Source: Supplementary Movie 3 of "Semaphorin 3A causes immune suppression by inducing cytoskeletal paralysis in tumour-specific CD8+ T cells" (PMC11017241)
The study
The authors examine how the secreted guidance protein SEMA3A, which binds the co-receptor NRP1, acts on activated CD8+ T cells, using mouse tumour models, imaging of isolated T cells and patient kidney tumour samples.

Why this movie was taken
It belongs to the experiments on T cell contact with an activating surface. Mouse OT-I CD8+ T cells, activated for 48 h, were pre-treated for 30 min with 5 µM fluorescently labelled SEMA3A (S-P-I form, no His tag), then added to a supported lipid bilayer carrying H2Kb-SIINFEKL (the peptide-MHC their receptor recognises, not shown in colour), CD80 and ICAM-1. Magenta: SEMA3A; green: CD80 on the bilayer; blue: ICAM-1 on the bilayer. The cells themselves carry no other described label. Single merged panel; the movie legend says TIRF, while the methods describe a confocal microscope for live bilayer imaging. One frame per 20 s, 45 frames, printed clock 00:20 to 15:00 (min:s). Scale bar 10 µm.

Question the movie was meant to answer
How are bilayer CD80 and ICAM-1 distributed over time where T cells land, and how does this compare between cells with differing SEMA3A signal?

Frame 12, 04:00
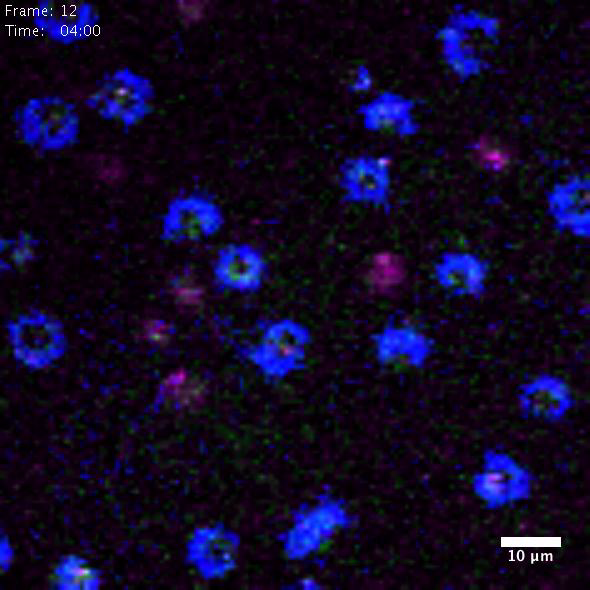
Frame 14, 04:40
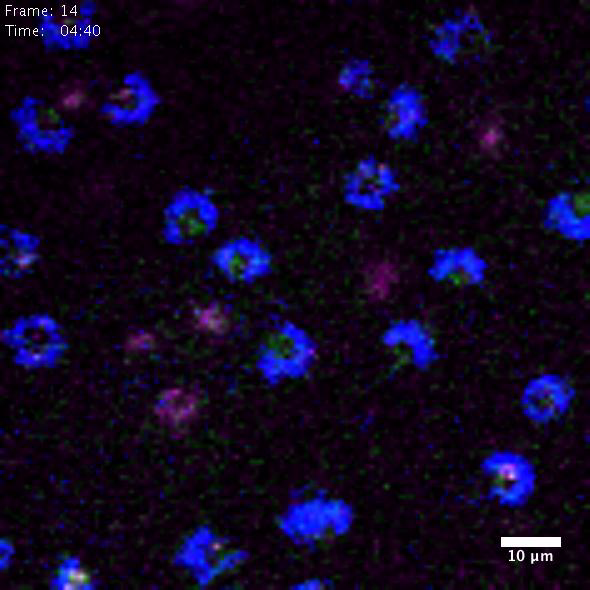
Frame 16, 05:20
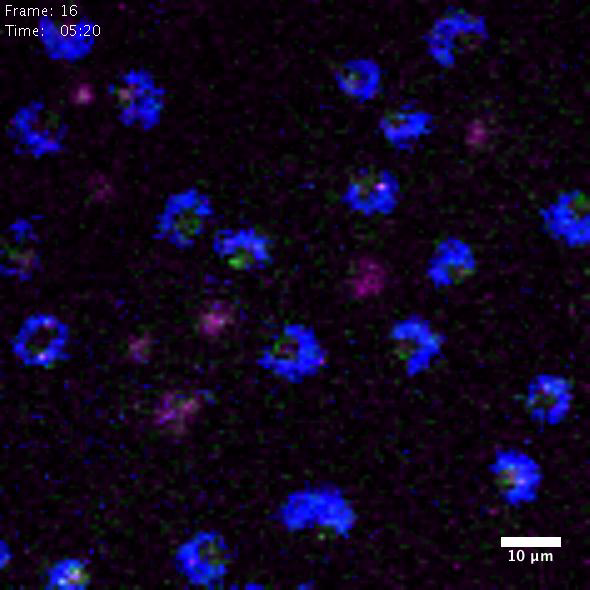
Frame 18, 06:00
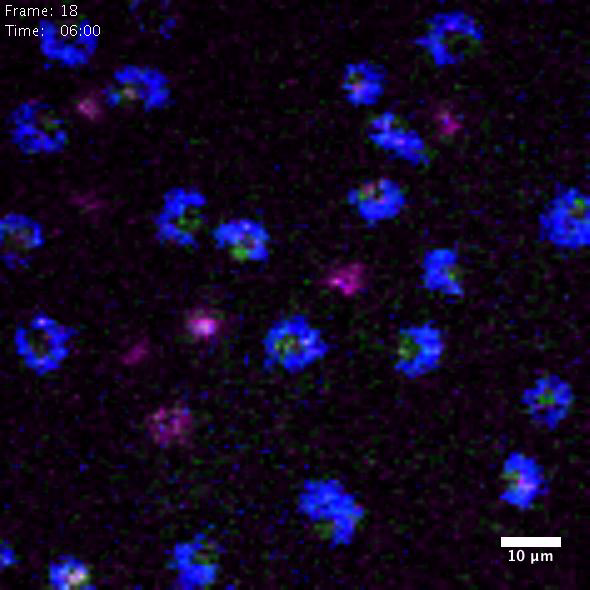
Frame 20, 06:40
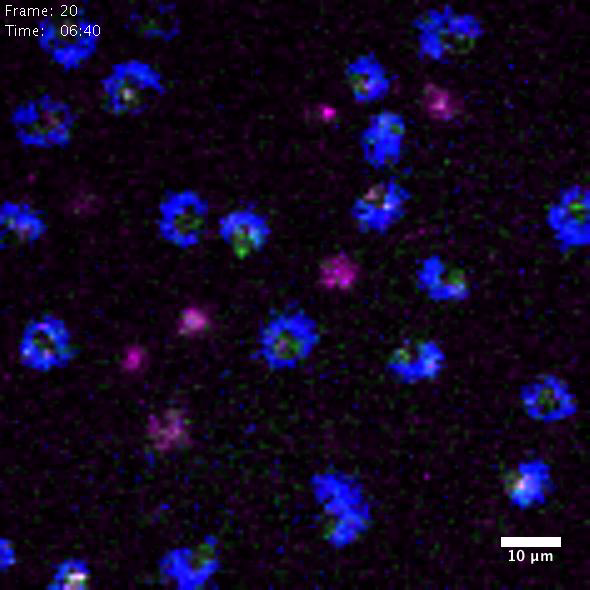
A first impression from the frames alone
The ICAM-1 zone circles the contact in a persistent sense, opposite in neighbouring cells, while captured CD80 hardly moves. Seen: crescents do not open and close at random. In each cell the ICAM-rich sector travels round the footprint in one lasting direction. The pair right of centre turns in opposite senses and completes about two turns by 15:00. CD80 stays nearly fixed beside the pivot. Established: T cell synapses on bilayers can break symmetry, and LFA-1 adhesion depends on actin. Inference: a rotating actin or adhesion wave at the edge makes LFA-1–ICAM-1 bonds turn over faster than CD28–CD80. Opposite senses exclude stage rotation and flow, and suggest each cell chooses its handedness spontaneously. Rotation of the whole cell remains an alternative, although fixed CD80 argues against it. The background mentions only ligand distribution, so a persistent rotating adhesion zone goes beyond it.

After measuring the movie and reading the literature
Some T cell adhesion crescents circle steadily
In one movie of killer T cells on an artificial antigen-presenting membrane, 4 of 20 tracked contacts swept their adhesion crescent round a slowly drifting centre without once reversing, two clockwise and two anticlockwise.

T cells land, gather ICAM-1 into rings, and from about 4 min many rings open into crescents. The first reader said the crescents then circle in a lasting direction in at least six contacts. The phenomenon is real, but the firm count is smaller: 4 of 20 tracked contacts, with 2 probable. Of the six contacts I match to that list, three are firm, two probable and one fails.

The best cases need little statistics. The pair right of centre draws repeated closed circles: +2.1 and -2.1 turns in 11 min, every 20 s step in the same sense. The compact upper contact makes -3.7 turns, and an upper-left contact +1.8. Length-matched achiral wandering rarely or never does this, worst-case p 0.0015 or less each, surviving correction for 20 contacts. The large lower contact and the central ring do not survive that correction. Net turns are unreliable in symmetric contacts, whose value changes with method, so the uniform sense carries the claim. Opposite senses in neighbours rule out stage rotation and flow.

What revolves is not known. CD80 stays near the pivot, moving little in four of the six contacts but by about 0.8-1.0 um in two. The first reader took fixed CD80 as evidence against cell rotation; a cell swivelling on its own centre would leave a central cluster in place too. The only cell-borne label, faint SEMA3A, follows ICAM-1 round in three contacts even after doubling the bleed-through correction, while four non-rotors show little. That leans towards the whole contact turning, but the other three contacts are not convincing and local membrane apposition could mimic it. A travelling adhesion wave is therefore possible and not preferred. Faster LFA-1-ICAM-1 than CD28-CD80 turnover was not tested and could not be.

The source paper calls such contacts classical synapses. Its Fig. 4c is one time point, Supplementary Fig. 5D is static asymmetry, and no rotation appears in the passages, review file or figures examined. The experiment was done once. The other five movies, all without a fluid bilayer, show no clear rotor, including 0 of 15 contacts by interference reflection.

Opened papers describe synapse symmetry breaking into migration, confined kinapses, myosin-dependent symmetry and outward actin waves. What remains new is persistent, individually handed circling about a near-fixed centre. The search covered openly licensed papers by title and abstract, and opened papers by keyword, so absence is weak evidence. The deciding experiment is an untreated bilayer control with LifeAct and a nuclear marker at 2-5 s per frame.

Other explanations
(a) Whole-cell swivel or tight circling on the centre, about 50%. For: faint SEMA3A signal, the only cell-borne label, co-orbits in phase with ICAM-1 in 5, 12 and 15 (1.41, 0.90, 1.04 um; reversed-phase 0.05-0.17) and survives doubled bleed correction (1.16, 0.67, 0.80 um); four non-rotors give 0.09-0.28 um. CD80 also co-orbits somewhat in 5 and 15. Against: not convincing in 3 (0.25 um), in 18 (0.44 falling to 0.34 um with its phase changing) or in 13 (reversed-phase amplitude 0.58 against 0.78). Surface SEMA3A would also brighten wherever membrane is pressed down, so it does not prove body rotation. CD80 fixed near the pivot does not argue against swivel about it; the first reader's argument fails here.
(b) Actin/adhesion front travelling round a still cell, about 35%. For: near-fixed CD80 in 3, 12, 18; swept footprint close to the original ring. Against: the SEMA3A result in 3 cells is more simply explained by (a). No direct test.
(c) Random flicker or tracking artefact: rejected for 3, 5, 12, 15; not rejected for 18 and 13 after correction. About 5% for the firm group.
(d) Stage rotation, flow or drift: rejected; adjacent contacts turn opposite ways and contacts 14, 9, 16 shift only 0.6-1.4 um.
(e) Produced by SEMA3A: untestable here, all cells pre-treated; about 10%.

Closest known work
Nearest opened: PMC7049817 (keyword passages): T cell synapse ring fluctuates, breaks symmetry and polarises into migration; WASP foci and tension oppose this. Same: ring to asymmetric contact. New here: the asymmetric sector goes round the contact for 2-4 turns with a kept, cell-specific sense.
PMC5775504 (opened): motile kinapses on ICAM-1 bilayers and confined kinapses on stimulatory spots. Same: motility without departure. Differs: confinement there comes from the spot; no rotation passage returned.
PMC3421155 (opened): symmetry breaking of ICAM-1 accumulation over time with and without myosin IIA. Differs: no rotation words matched.
PMC12936205 (opened): actin waves at the lymphocyte synapse carry microclusters outward; keyword search for rotation, spiral or circumferential motion returned only optics.
PMC6799977, PMC8666840 (abstracts only): waves setting migration modes in models and Dictyostelium.
From memory, untested: rotating lateral waves and circling of single cells are a known kind of behaviour.

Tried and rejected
Step-sign shuffle was too lenient; replaced by length-matched persistent-walk nulls. In my first version cell 3 had not met the tested threshold because its track is shorter; the matched test now supports it. Moving-average centre biased CD80 phase; replaced by drift-plus-orbit and quadratic-centre fits. CD80 on the open side in co-rotating averages dropped as evidence, because a check gives in-phase components instead. Perpendicular motion dropped as independent proof (contact 9). CD80 modulation in the co-rotating frame mostly did not beat the shuffled null. SEMA3A as a body marker: consistent in 3 cells only. Track 11, with the bright CD80 streak, is a dragging contact, not a rotor. No handedness bias (2:2, too few).

